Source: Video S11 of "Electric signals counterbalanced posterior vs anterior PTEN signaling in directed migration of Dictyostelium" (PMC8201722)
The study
The authors apply direct-current electric fields (EF) to developed Dictyostelium cells in a custom chamber and film migration and GFP-tagged signalling proteins, with or without the gene pten and with or without actin polymerization.

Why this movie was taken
To follow a PIP3 reporter in the field before and during actin disruption. The grey signal is probably PHCrac-GFP, a PH domain that binds PIP3. The arrow marks the EF: anode (+) at the top, cathode (-) at the bottom; strength probably 20 V/cm or more. Latrunculin A, which blocks actin polymerization, is added during the recording (about 460 s in the matching figure) and labelled on screen. Single panel, fluorescence; clock from 0 to 940 s, with time zero probably EF on; stated interval 20 s. No scale bar.

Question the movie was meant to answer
Where is the GFP signal in the cells during the field, how do cell shape and movement behave, and does any of this change after latrunculin A?

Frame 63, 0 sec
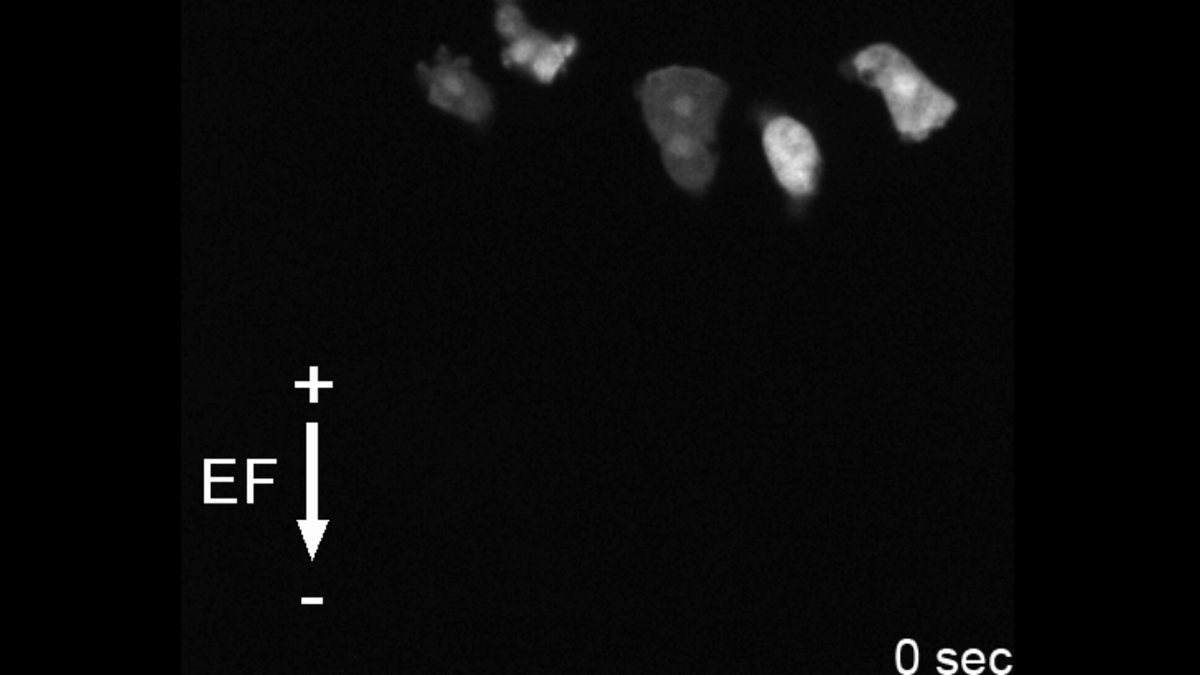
These developed Dictyostelium amoebae crawl by polymerizing actin at a protruding front, while myosin II contracts the rear. At the front, PI3K makes the membrane lipid PIP3, and PTEN removes it at the sides and back. The reporter is probably PHCrac-GFP, whose PH domain leaves the cytosol when PIP3 appears, so a bright crescent at the membrane would mark a PIP3-rich front. In other work, developed cells migrate toward the cathode in a field. The experiment asks whether the field orients this signalling and movement, and what survives once latrunculin A stops actin polymerization.

The amoebae first crawl without a field, through 15 images labelled "no EF" (about 300 s if the 20 s interval applies). They change shape freely and head in different directions: the broad dim cell drifts more than a body length toward the future anode, the bright oval cell wanders in and ends up heading anodally too, and the bright angular cell already moves cathodally. Actin is clearly working, yet the reporter stays cytosolic and nuclear, with only brief, faint edge patches. This is a true field-off baseline: crawling here does not need a strong, lasting PIP3 crescent.

At clock zero, when the label changes to the field arrow, the cells still share no polarity and show no crescent facing the cathode. The broad cell has a faint rim on its anodal edge, too weak to call PIP3 recruitment. It has carried two bright nuclei in one body throughout, so it is binucleate rather than two touching cells. Brightness differences between cells probably reflect expression level or thickness rather than PIP3.

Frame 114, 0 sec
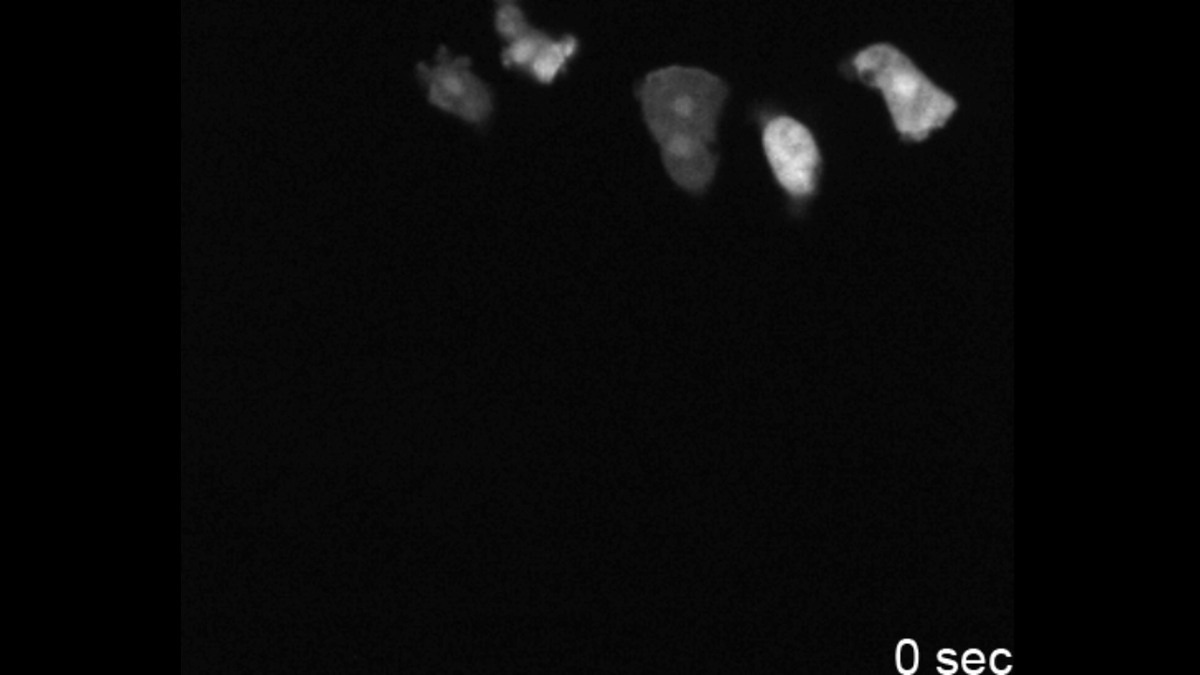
The cells have not yet had time to respond: the clock still reads 0 s, and every knob, lobe and edge is unchanged, as is the mostly cytosolic reporter. Crawling Dictyostelium normally remodel their pseudopods within tens of seconds, so stillness this complete means one starting image is being held, not that the amoebae are paused or their actin is inactive. The field arrow blinks on and off over this held image as an annotation, so it is not evidence that the field is being pulsed or switched off.

This remains the baseline, with varied cell shapes, no shared front and no clear PIP3-rich crescent facing the cathode. It says nothing yet about whether the field orients the cells.

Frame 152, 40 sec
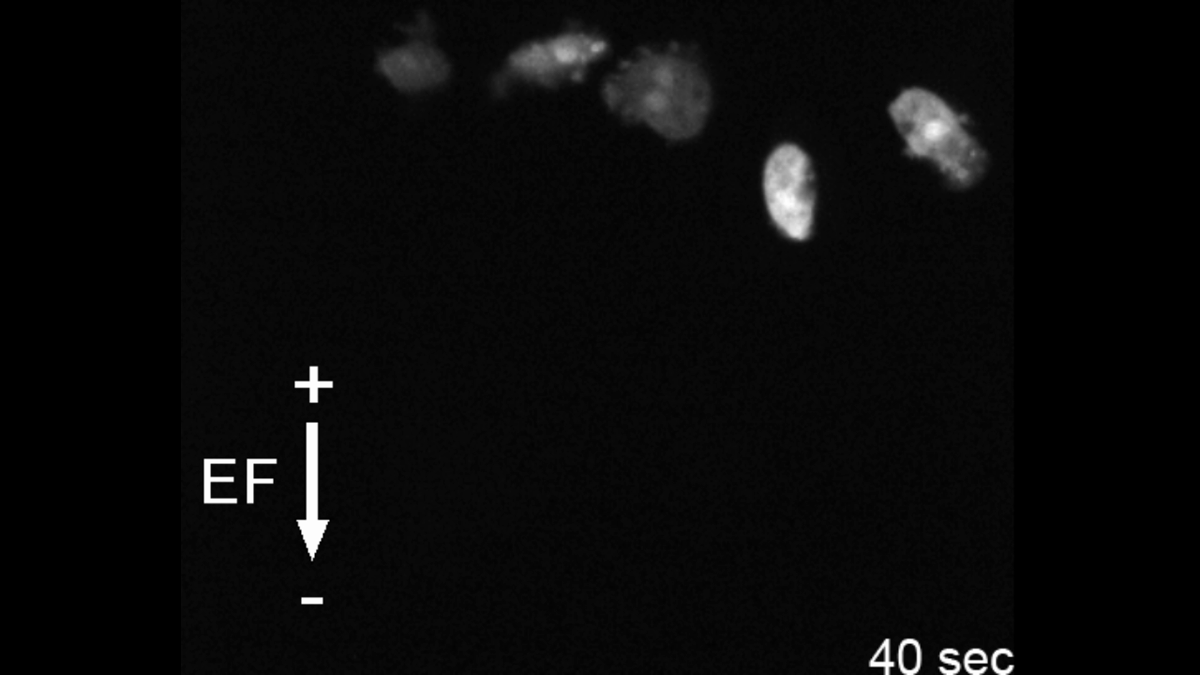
The amoebae are remodelling actively but not yet steering together, and much of their motion continues what they were doing before the field. The broad dim cell and the dimmest small cell keep moving anodally, the broad one pulling in its cathode-facing lobe and rounding up. The angular cell continues cathodally. The oval cell is the one that changes course: it had been heading anodally, but by 20 s it pushes a swollen lobe toward the cathode through a narrow neck, and by 40 s the body has filled it and moved that way. This could be a first response to the field or an ordinary spontaneous turn. The knobby cell stretches across the field. Such fast shape change implies working actin and probably myosin contraction, but 40 s may be too short for the field to override each cell's existing polarity.

The reporter remains mostly cytosolic and nuclear, with no distinct crescent even at the oval cell's cathodal tip, so PIP3 polarization is not detectable; a brief or weak patch could be missed. Small knobs now roughen the broad cell's edge and the angular cell's cathodal end; they could be blebs or retracting membrane. The broad cell's two nuclei move closer together as its body rounds.

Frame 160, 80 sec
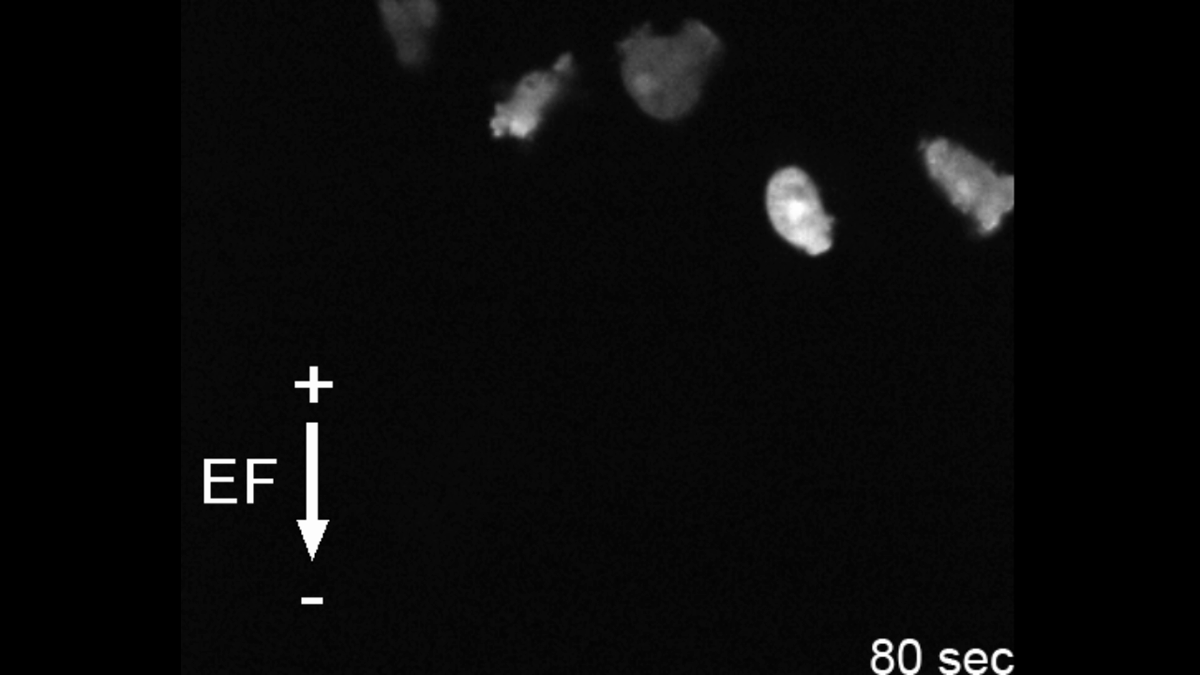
Three of the five amoebae now push fronts toward the cathode, while two keep moving toward the anode, so the field has not yet imposed one direction. The oval cell extends a blunt cathodal protrusion by 60 s, then bends it sideways. The knobby cell breaks into lobes and reorganizes, ending with a broad cathodal end and a thin anodal tail. The broad cell raises two anodal horns above a smooth cathodal side, and the dimmest cell is sliding out of view anodally, its narrow end trailing.

The angular cell gives the first hint of PIP3 recruitment under the field: at 60 s the reporter lines its broad leading edge, which splits into two protrusions by 80 s, one of them partly out of view. PI3K activity there probably promotes actin assembly, though a folded or thicker edge could also look brighter. Because its roughened cathodal end became the front, retraction is now a less likely explanation for those earlier knobs. Dark vacuoles in this cell and the oval one fade by 80 s, perhaps contractile vacuoles emptying.

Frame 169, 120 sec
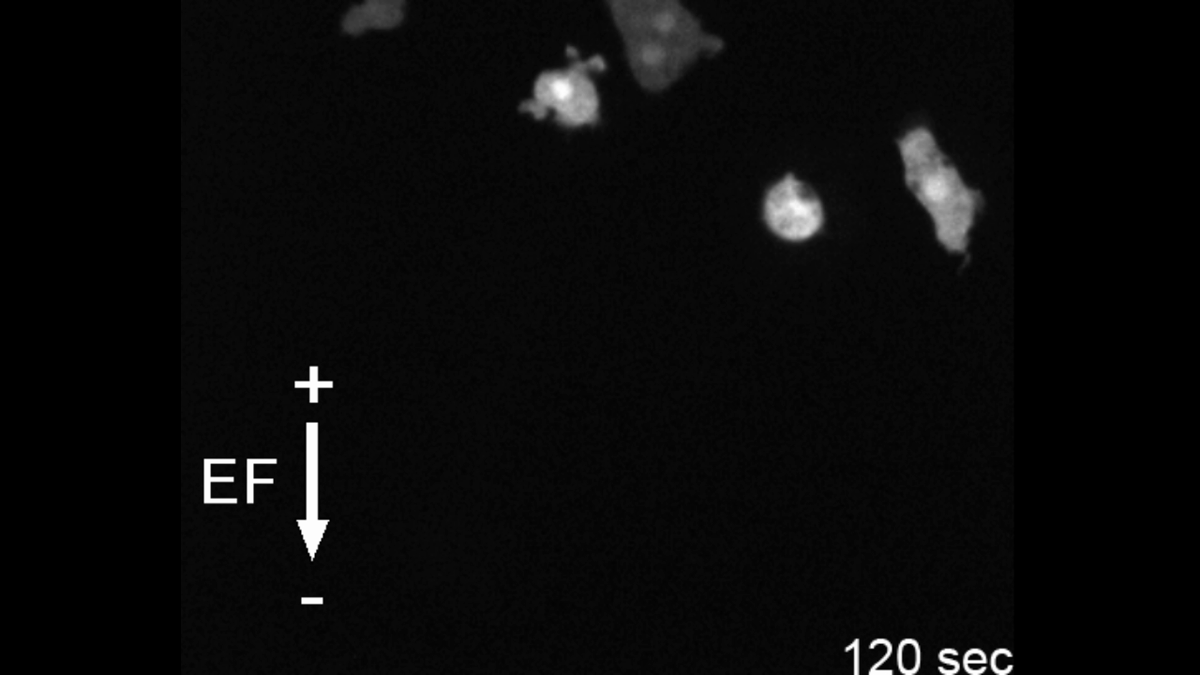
The field still does not hold these amoebae to a cathodal front: two cells give up fronts they had pushed that way. The oval cell tapers cathodally at 100 s, then retracts and rounds by 120 s, while a dark hollow grows on its anodal side, perhaps a refilling contractile vacuole. The angular cell has a broad cathodal front with faint reporter-rich patches at 100 s. By 120 s that end has narrowed to a thin strand, its side lobe has shrunk and its anodal end has lengthened, perhaps beginning a reversal. The patches have faded, consistent with short-lived PIP3.

The knobby cell splits into lobes at 100 s, one ringed by reporter, perhaps a PIP3-lined macropinocytic cup or simply a rounded lobe in focus. The body then gathers beside it, moving mainly across the field. The broad cell advances anodally with a tapered cathodal rear; its two nuclei separate again as it spreads. The dimmest cell has nearly gone, its visible part now lying across the field.

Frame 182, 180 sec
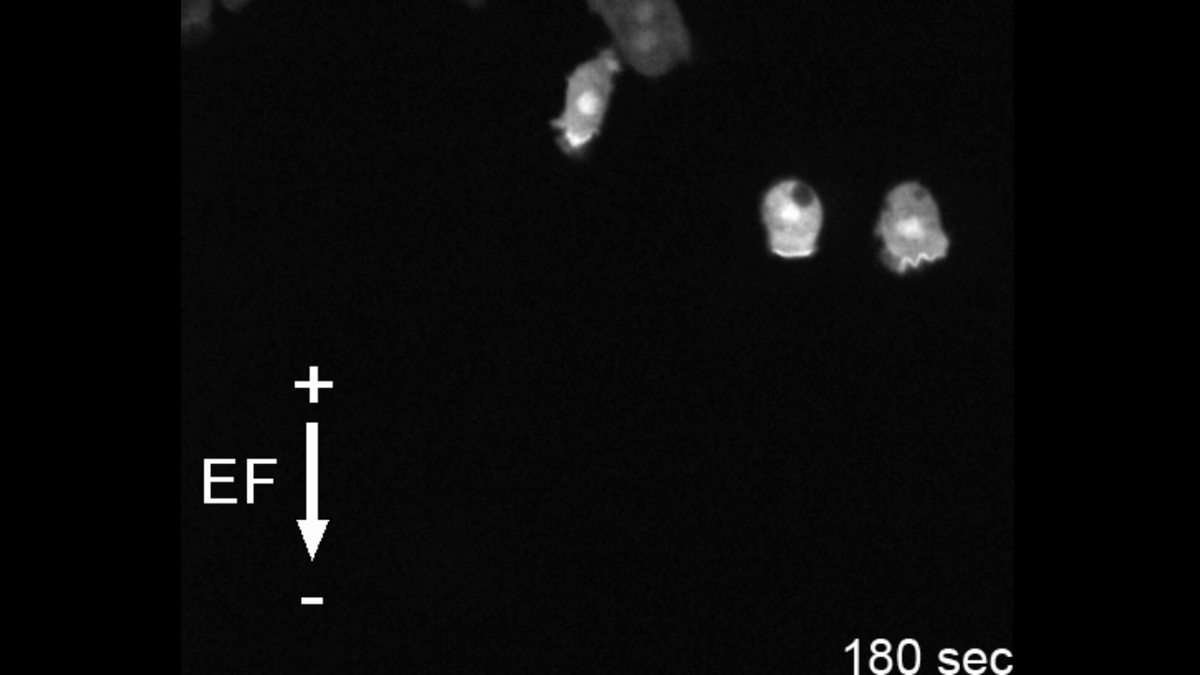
Three cells now show a PIP3-rich front facing the cathode almost together, the first clear sign that the field orients this signalling; nothing comparable appeared in these cells before the field. At 160 s the oval cell is still round with diffuse reporter. By 180 s it has pushed out a squared cathodal protrusion edged by a sharp reporter line, while its presumed contractile vacuole sits anodally. The angular cell draws in its anodal end, lobes cathodally by 160 s, then lines a scalloped front, so the reversal suggested earlier did not follow. The knobby cell gains a reporter patch at its cathodal end, while its anodal lobe, which pressed against the broad cell at 160 s and looked slightly brighter there, thins. That brightness could be PIP3 or simply the two cells overlapping.

Reporter at advancing edges fits PHCrac better than rear-enriched myosin II, and PI3K there probably promotes actin assembly. Appearance within 20 s in separate cells suggests a shared cue. The delay fits a response that builds up: in other work, directedness rises gradually over about 10 min of field at 10-15 V/cm (PMC6679393). The broad cell, still shifting anodally as it did before the field, shows no crescent.

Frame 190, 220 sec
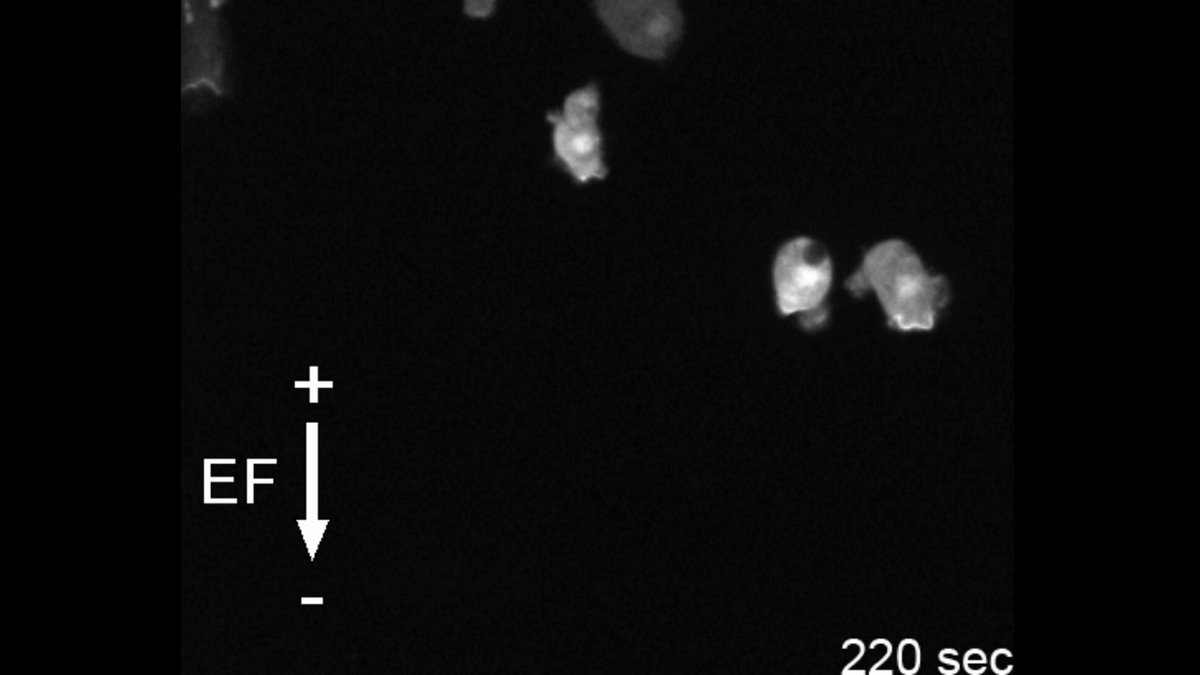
The field's steering now holds: the three cells that built cathodal PIP3-rich fronts keep moving that way. A large, very dim cell, broader than the dimmest one that left, enters from the anodal side beyond the knobby cell, its advancing cathodal edge lined by a thin ribbon of reporter. The oval and angular cells both advance about two-thirds to three-quarters of a body length in 40 s, too directed for the wandering seen earlier.

The fronts are still rebuilt continually. The angular cell smooths its scallops into one crescent by 200 s, then folds it into a jagged line by 220 s while faint lobes extend from its sides. The oval cell narrows its front, then pushes a dim lobe past the reporter-lined edge, perhaps a thin pseudopod or a bleb. The knobby cell has a strong cathodal patch at 200 s that weakens by 220 s, as its tapered rear shortens into lobes. So PIP3 patches probably turn over within tens of seconds, while the field biases where new ones form.

The broad cell remains an exception, drifting anodally without a crescent; its weak expression might hide a faint one.

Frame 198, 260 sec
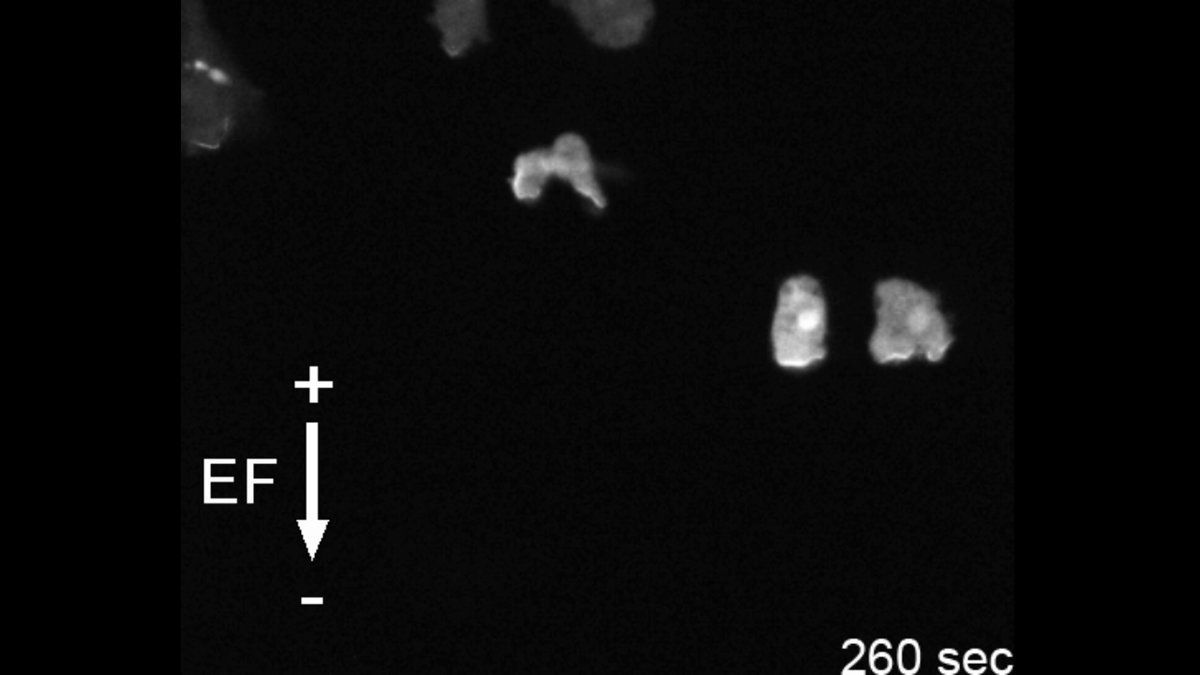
The field now biases where these amoebae renew their PIP3-rich fronts, and the shape of each front stays free to change. The oval cell loses its dim lobe and pushes out a narrow neck capped by a reporter crescent at 240 s. By 260 s the crescent spans a squared, full-width front and the rear has followed, as expected if PI3K signalling and actin assembly spread along the leading edge. Its vacuole shrinks stepwise, consistent with emptying.

The angular cell splits its front into two crescent-lined lobes, then advances as one broad, notched edge while its side lobes and a thin rear strand disappear. The knobby cell compacts, then forks into two reporter-lined arms, both reaching cathodally, so competing fronts can share the field's direction.

A smaller dim cell comes into view from the anodal side with a faintly lined cathodal tip; it resembles the dimmest starting cell in size and brightness and may be that cell returning, now cathodally. In the large dim arrival, bright spots trail behind the advancing ribbon, perhaps macropinosomes or a following cell's front. The broad cell, still without a crescent, drifts mainly across the field.

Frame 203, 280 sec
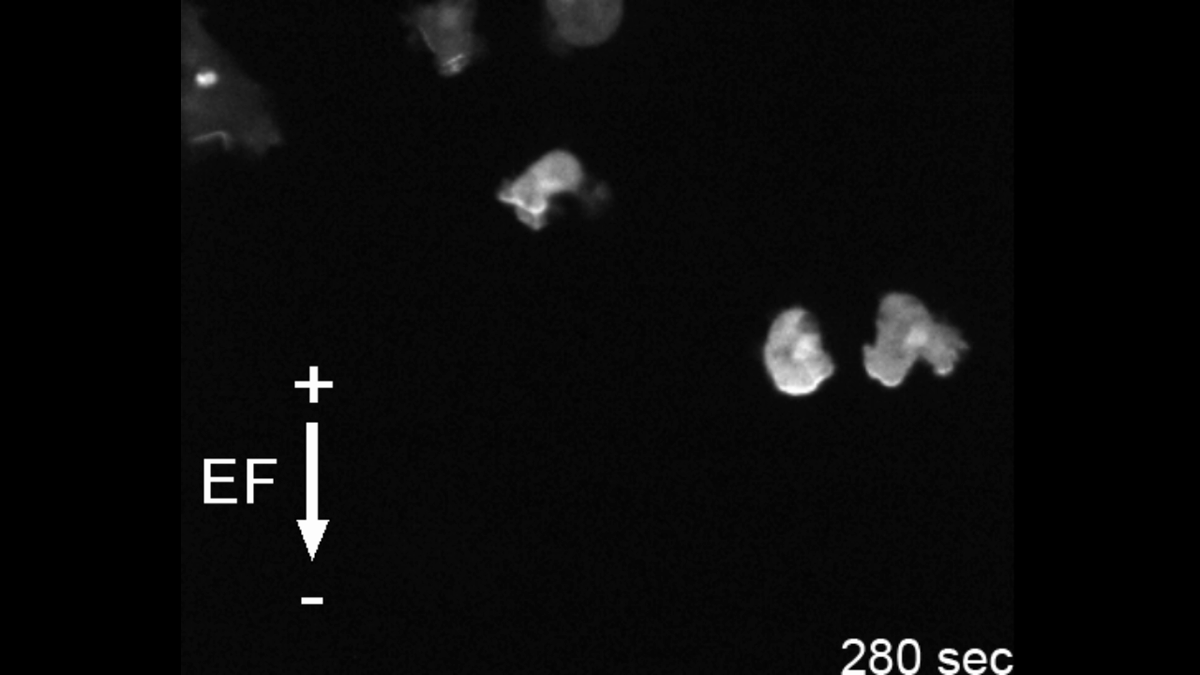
The knobby cell resolves its competition between two cathodal arms in 20 s. One arm nearly vanishes, leaving a faint remnant that is retracting or out of focus, while the other gains a sharp reporter line. Competing PIP3-rich fronts probably share limited signalling and actin components, so one can win even when both face the cathode. A dim lobe extends beyond this line, as in the oval cell at 220 s. It could be a bleb, or a pseudopod outrunning an older PIP3-rich edge.

The angular cell is still split: its notch deepens between two cathodal lobes, with the stronger crescent on the larger one. The oval cell advances while rounding its crescent, and a dark anodal hollow reappears, consistent with its contractile vacuole refilling.

The newest dim arrival also advances, with short reporter bands at its cathodal tip. The broad cell still shifts mainly across the field without a crescent, so steering remains uneven between cells.

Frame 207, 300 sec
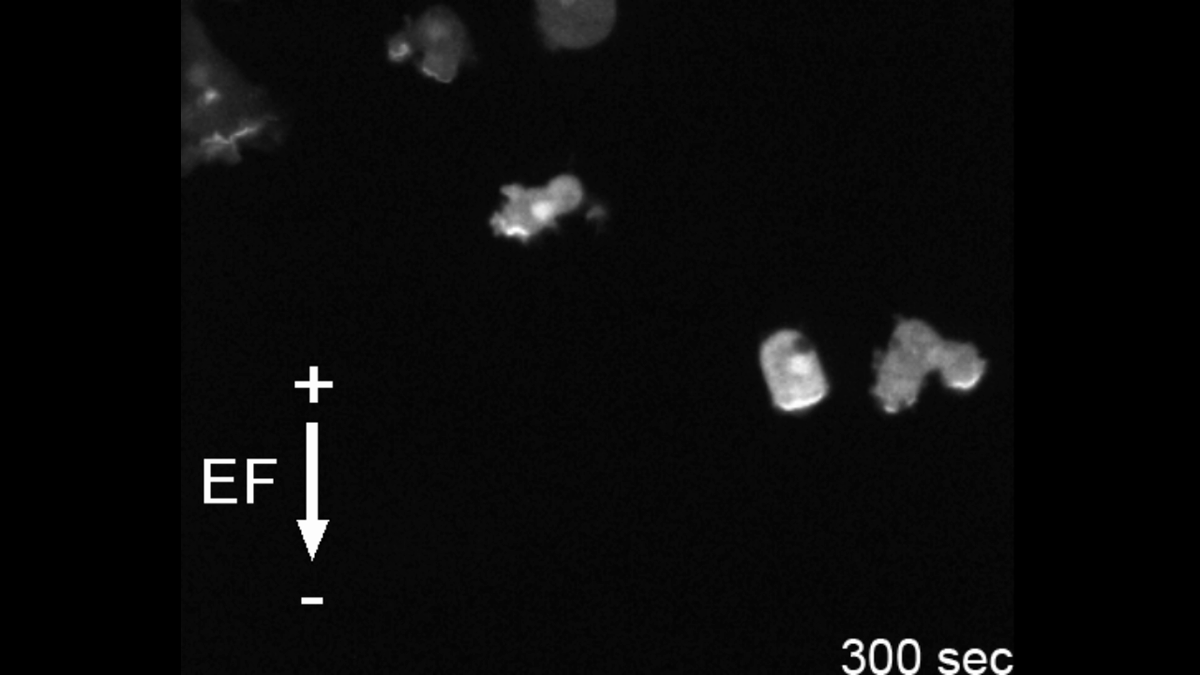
The angular cell redistributes PIP3 between its two cathodal lobes, reversing which one is favoured. The larger lobe's smooth crescent breaks into small patches on a frayed tip, while the smaller lobe swells and gains a broad, sharp crescent. Yet the larger lobe still advances as its reporter fades, so protrusion probably outlasts a PIP3 patch or runs partly on other signals. The brighter lobe at any moment is therefore not a settled winner, and the field biases both toward the cathode without choosing between them.

The oval cell keeps one front, which flattens into a straight, reporter-lined edge as the body advances. In the knobby cell, reporter now lines the cathodal margin, where a dim lobe projected before. This fits a protrusion that later acquired PIP3, though a bleb filled in behind is possible.

The newest dim cell lines its cathodal edge and also forms a reporter-rich side lobe, perhaps a macropinocytic cup. The other dim arrival's ribbon becomes longer and jagged, with membrane extending beyond it. The broad cell still lacks a crescent.

